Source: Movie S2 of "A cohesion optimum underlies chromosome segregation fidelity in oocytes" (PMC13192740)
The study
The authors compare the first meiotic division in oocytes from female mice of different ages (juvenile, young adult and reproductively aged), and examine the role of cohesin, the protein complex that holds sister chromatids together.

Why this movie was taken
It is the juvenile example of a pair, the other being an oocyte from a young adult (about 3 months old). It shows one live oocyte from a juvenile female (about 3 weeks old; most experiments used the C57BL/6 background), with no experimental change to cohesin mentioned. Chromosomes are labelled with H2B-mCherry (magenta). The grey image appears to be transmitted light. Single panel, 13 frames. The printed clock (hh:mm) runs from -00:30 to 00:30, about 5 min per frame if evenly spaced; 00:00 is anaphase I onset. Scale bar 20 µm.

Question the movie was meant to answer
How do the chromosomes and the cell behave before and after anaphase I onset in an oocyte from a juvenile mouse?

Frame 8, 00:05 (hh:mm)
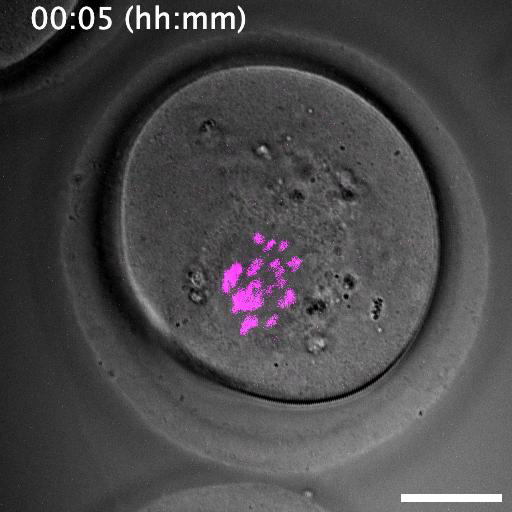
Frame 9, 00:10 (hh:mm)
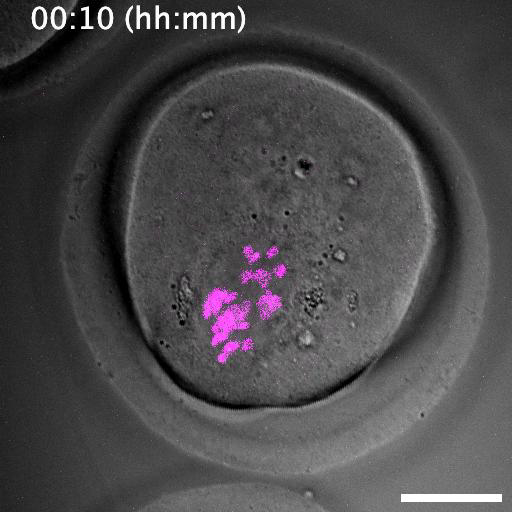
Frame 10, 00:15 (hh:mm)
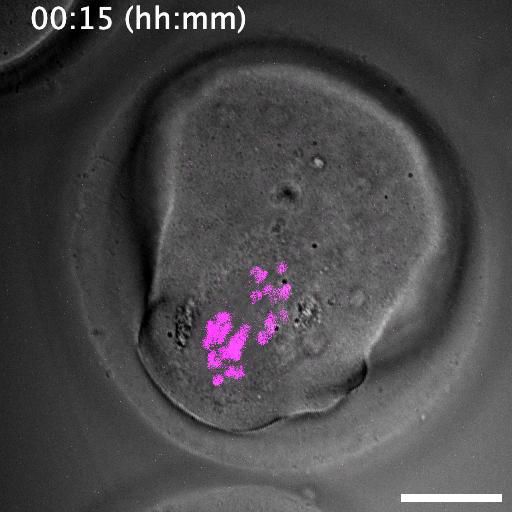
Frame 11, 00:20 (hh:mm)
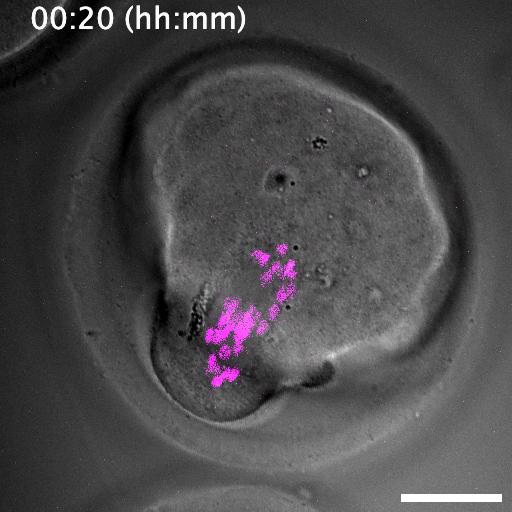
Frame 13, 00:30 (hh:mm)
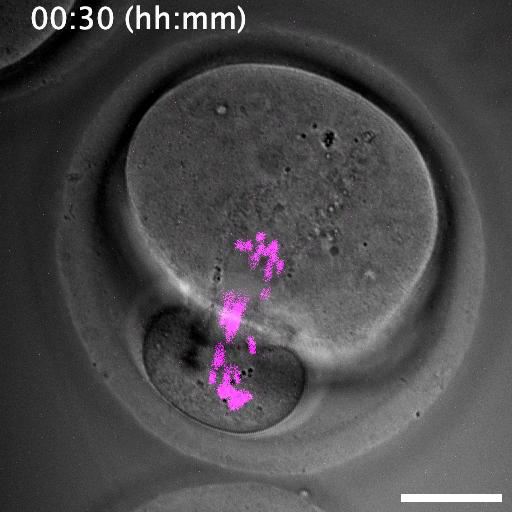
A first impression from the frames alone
A dense block of chromatin lags at the division plane and becomes a streak along the division axis. Seen: thick H2B-mCherry-marked bars lie along the division axis at 00:15. By 00:20-00:25 they form a compact clump at the constriction, apart from one set in the egg and one in the polar body. By 00:30 the clump is narrower and still straddles the boundary. Known: arm cohesin must be cleaved for homologues to part, and cohesin is generally more abundant in younger oocytes. Inference: several bivalents are probably still joined and pulled from both poles. A possible cause is that this juvenile oocyte has more arm cohesion, or more tightly held arms, than its separase can remove in one burst. Many bivalents part promptly while a subset does not, so the failure looks selective and not a general lack of anaphase.

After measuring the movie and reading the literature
Chromosomes lag in a juvenile mouse egg's division
In one oocyte from a juvenile mouse, a clump of chromosomes making up roughly a third of the signal is still caught across the pinching plane 30 minutes after division starts, which is what the source paper itself shows in this same cell and explains by overly strong cohesion.

Not testable here: whether the clump holds joined homologues, and what becomes of it after 00:30. The file has one H2B label, a flat view and no later frames.

When an oocyte divides, paired homologues should part and leave a clear gap where the cell will pinch. The one young-adult movie does this: the middle third of the chromosome span is empty in 6 of 6 frames from 00:05. The one juvenile movie does not. From 00:15 to 00:30 its middle third holds 28-34% of the labelled area, and four thresholds agree. From 00:20 there is an egg set, a polar-body set and a mass between them. The mass narrows from 8.7 x 6.5 to 10.0 x 5.1 um between 00:25 and 00:30, and the furrow runs across it in both frames. At 00:15 the bars are still merged with the polar-body side, so the clump is distinct only from 00:20. The observation is confirmed.

It is also the movie's stated subject. Fig 1A shows this cell, turned 90 degrees, with an arrow on this clump. The authors count lagging in 92.2% of juvenile and 15.1% of adult oocytes, find more REC8 in juveniles, and reduce lagging by three ways of lowering REC8 and by adding separase. Those are the tests the first reader asked for. Hybrid mice show similar trapped chromosomes through SGO2; the source finds SGO2 in its normal place in juveniles.

Some evidence limits the reading. The rescues are partial. Adults sometimes lag. Because 92.2% lag but 23.3% of those completing the division are aneuploid, many laggards probably resolve, so a clump at 00:30 need not mean a final failure (inference). H2B cannot separate joined homologues from trailing dyads.

The first reader's claim that most bivalents part promptly did not hold. The leading quarters are 12.6 um apart at 00:05 and 17.9 um at 00:15, against 23.0 and 31.3 um in the adult; the furrow is later by eye. By 00:30 the order reverses, 28.5 against 25.4 um, as the adult sets draw back. The paper reports late anaphase onset, a different quantity, and I found no plot of speed after onset. With one cell per age this is a lead, not a result, and tethered chromosomes could cause the slowness.

Verdict: real, well explained, already shown in this same cell. Low score. A cheap follow-up is to measure pole-set separation and furrow time in the existing 44 juvenile and 51 adult stacks.

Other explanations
1) Dyads already separated but trailing, from weak or merotelic attachment or arm tangling: about 30% for much of the clump; overlaps with the best explanation, since it could follow late cohesin removal. Against it as sole cause: the cohesion rescues. Not excluded by H2B. 2) Slow whole division in this cell, from low separase or weak spindle drive: about 20% as a contributor. For: smaller leading-quarter separation at every frame from 00:00 to 00:25 and later furrow by eye. Against: one cell per age, two-dimensional view, tethered chromosomes would themselves slow the spindle, and the adult ends shorter by 00:30. 3) Two clean sets overlapping in projection: about 3%; three axial peaks speak against it. 4) Injection, light damage or focus artefact: about 3%; the adult carried the same label. 5) Misaligned chromosomes before onset: about 3%; plate span at -00:05 is 8.2 um against 8.5 um in the adult, and misalignment does not differ with age, p=0.69. 6) SGO2 protecting arm cohesin as in hybrid mice: about 3%; SGO2 stays at centromeres in juveniles.

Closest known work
PMC13192740 (source, opened): same cell, same event, same explanation; nothing is left as new in the finding. PMC12871464 (passages opened): hybrid domesticus x spicilegus oocytes with chromosomes trapped between egg and polar body, from SGO2-driven overprotection of cohesin; same appearance, different cause. PMC7341875 (abstract only): Nampt loss gives longer spindles, slow post-anaphase movement and deep furrowing; no cohesion claim. PMC6680117 (abstract only): laggards in mouse anaphase II. What remains unreported in what I read is only the slow separation of the leading chromosomes, in 1 cell against 1.

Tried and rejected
Overlap of two sets: rejected by three axial peaks. Threshold effect: rejected over four cut-offs. Repeated frames: none. Counting chromosomes by brightness: dropped, display clipped. Connected components at 00:15-00:20: dropped, clump fused with the polar-body set. Clump wholly on one side of the furrow: rejected. 'Many part promptly, so selective': not supported. A lasting lead of the adult in separation: not so, the order reverses by 00:30.

